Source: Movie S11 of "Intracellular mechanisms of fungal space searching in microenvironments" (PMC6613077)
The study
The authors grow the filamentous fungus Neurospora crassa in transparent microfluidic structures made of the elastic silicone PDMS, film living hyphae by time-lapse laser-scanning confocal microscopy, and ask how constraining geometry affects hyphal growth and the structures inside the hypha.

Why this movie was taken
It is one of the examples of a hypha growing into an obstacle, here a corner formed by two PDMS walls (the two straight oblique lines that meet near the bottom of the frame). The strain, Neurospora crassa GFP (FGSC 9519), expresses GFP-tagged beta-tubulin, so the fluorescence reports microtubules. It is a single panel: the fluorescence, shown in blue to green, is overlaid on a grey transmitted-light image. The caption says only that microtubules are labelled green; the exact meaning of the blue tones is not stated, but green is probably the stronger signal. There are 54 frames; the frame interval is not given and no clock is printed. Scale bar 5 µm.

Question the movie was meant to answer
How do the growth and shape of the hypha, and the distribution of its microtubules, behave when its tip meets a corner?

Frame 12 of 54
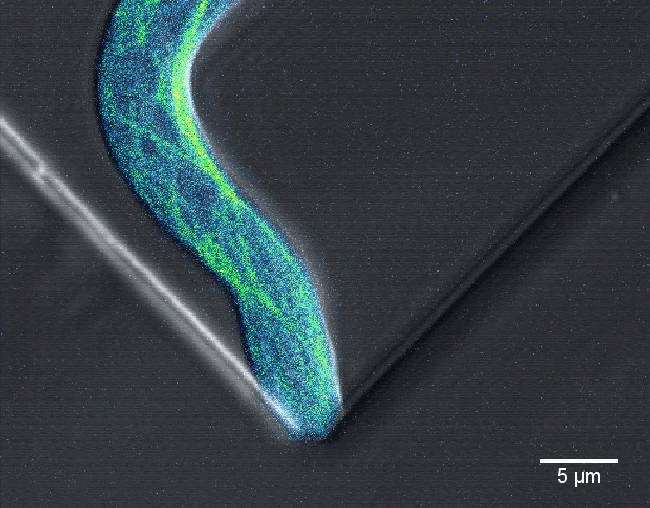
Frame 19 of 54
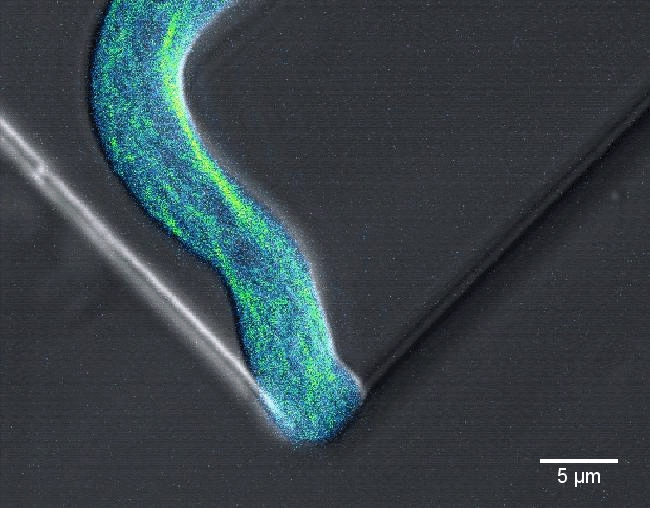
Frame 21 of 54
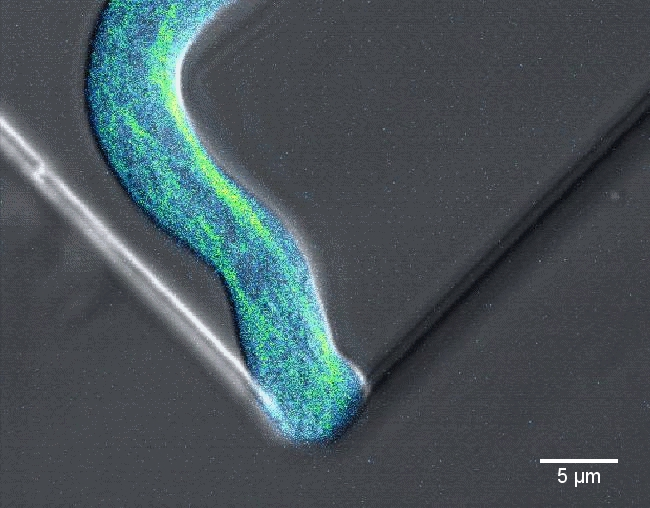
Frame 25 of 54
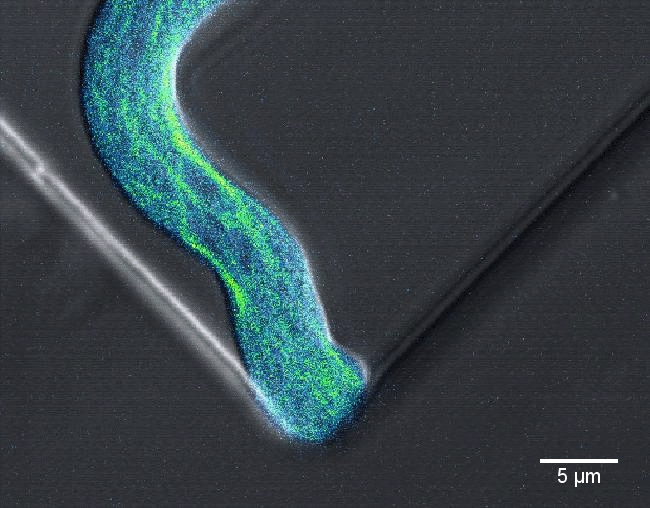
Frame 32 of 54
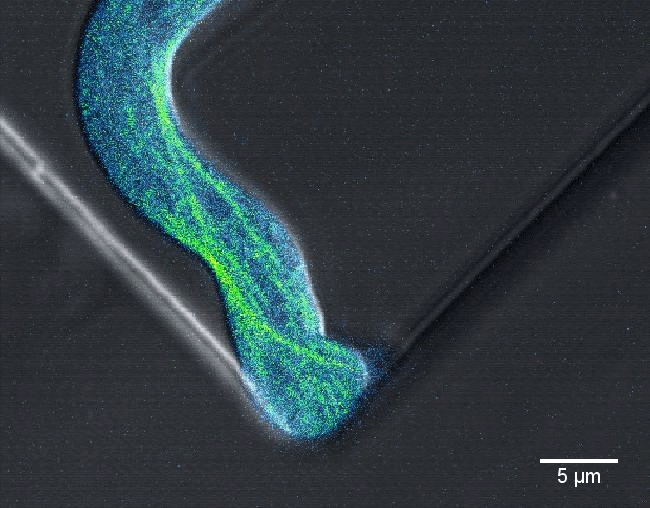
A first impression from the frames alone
Escape in two steps: a slow swelling that stalls, then a separate fast tip leaving from another depth. Seen: after the apex wedges (about frame 12) a shoulder creeps along the second wall at roughly 0.15 µm per frame. Around frames 29-32 a faint tubulin haze appears beyond its edge and then advances at about 0.6 µm per frame. The sharp curved rim of the shoulder stays in place to frame 54, with the new tube beyond it. Known: the study's legend describes an orthogonal branch near the parent apex. Inference: the shoulder may be a failed or merely inflated turn of the old apex, and the successful tip may be a second growth centre that had to form outside the focal plane, where the apical wall was less confined. One apex turning out of plane would look similar. The delay of some 16 frames between swelling and escape is not explained by the background.

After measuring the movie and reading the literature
Blocked fungal tip swells, then exits elsewhere
In one filmed corner, a blocked fungal thread swelled slowly along one wall and then sent out a faster tip, apparently from another depth; the authors already describe this bulge-then-branch sequence, and the seeming pause is largely because the new tip starts outside the imaged layer.

What cannot be tested comes first: this movie has no z-stack, no apical vesicle marker and no clock, and it is a single corner event.

A growing Neurospora hypha enters a corner and cannot go on. Its tip, which had advanced about 0.9 µm per frame, gives way to a shoulder that creeps along the second wall at 0.16-0.17 µm per frame, gains 2.3-2.5 µm between frames 12 and 28, and slows as it goes. The shoulder's rim then stays put to the end. Beyond it a tubulin haze, clear by frames 29-30, brightens to most of the body level by frame 35, and its edge runs along the wall at 0.5-0.6 µm per frame. The first reader's numbers hold.

The delay needs correcting. The transmitted-light image shows a soft front at frames 26-29, before the strong tubulin rise, and a straight line through frames 29-33 meets the rim near frame 25, while the shoulder still creeps. That date is approximate: a quadratic fit gave no crossing, and one of three lanes had no clean early ridge. The front then accelerates from 0.34 to 0.68 µm per frame, although the fluorescent edge slows. The phases thus overlap; there is no static pause.

Departure at another depth is inferred here. It is seen in one other movie of five: in S8 the bulge widens in focus for about 16 frames, faint haloed tips appear beyond it, and refocusing sharpens the daughters while the parent blurs. S10 shows a bulge left behind by a new tip, by eye. S7, with acute contact, shows no such phase.

The paper already explains the sequence. Its 'hit & split' (n = 37) has uniform bulging to 2.3 ± 1.3 µm, loss of the Spitzenkörper, and renewed polarised growth about two minutes after contact, and it cites S11 as similar branching. The shoulder is better read as that bulging stage than as a failed turn. The size match is loose, since the S8 bulge reaches about 4.3 µm per side.

Whether a second growth centre forms, or one apex rolls out of plane, cannot be told. The paper's FM4-64 data on other collisions favour a new centre; in Candida the Spitzenkörper keeps oscillating through a collision.

One caveat I did not find in the paper: it says the S11 bud is at first not populated with microtubules. If the bud starts out of focus, that early emptiness is confounded. My texture measure could not decide it. A z-stack with an apical marker would.

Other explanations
1. One apex turns continuously out of plane without losing its growth centre (about 35% as the mechanism beneath the sequence; compatible with the explanation above). For: the grey front overlaps in time with the creeping shoulder and accelerates gradually. Against: in the paper's FM4-64 head-on collisions the Spitzenkörper disappears and daughter ones form, but that was not measured in this corner.
2. The early bud is in the imaged plane but poor in tubulin, as the paper's wording would have it (about 20%). For: filaments are hard to see in the tube even at frames 35-41. Against: the early outline is soft and the whole tubulin signal, diffuse included, is faint and then fills in.
3. The rim is only an optical edge of one continuous tube (about 15%). For: transmitted light is not sectioned. Against: the rim was the shoulder's edge before the tube existed and does not move with it.
4. The shoulder is a failed turn and not a normal bulge stage (about 10%). Against: its size and the order of events in S8.
5. Refocus or drift makes the haze (under 5%). Against: the parent stays sharp and wall shifts are under 5 px.
6. Another hypha enters behind the bulge (under 3%). Against: none is seen entering.

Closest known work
Nearest: PMC6613077 (source, opened). Same bulge, then renewed polarised growth, and it cites this movie as similar branching. What is left: speeds in this one corner event, the overlap of the two phases, and the focus caveat.
PMC12109565 (opened, passages): same field of work; names collision-induced branching as the operating routine in dead-end corners and attributes it to turgor; no two-step kinetics in the passages read.
PMC4371639 (opened, passages): Candida albicans; perpendicular collision delays reorientation while the Spitzenkörper oscillates, and new growth starts before it settles. Similar delay, different Spitzenkörper behaviour.
PMC8163874, PMC7481688, PMC8092280, PMC11684722: search results only, not opened.

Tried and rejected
Filament texture of the new tube against shoulder and parent failed as a test: the parent, which visibly holds microtubules, scored about the same (0.06-0.08 against 0.06-0.07), because the display signal is saturated and noisy. A quadratic back-extrapolation of the grey front gave no real crossing, so frame 25 rests on a linear fit to five points and is approximate. Ridge values pinned to the search limit up to frame 28 in the middle lane were not used. The third lane did not give a clean early ridge. S10 was judged by eye, not measured. S8 bulge size exceeds the published mean.

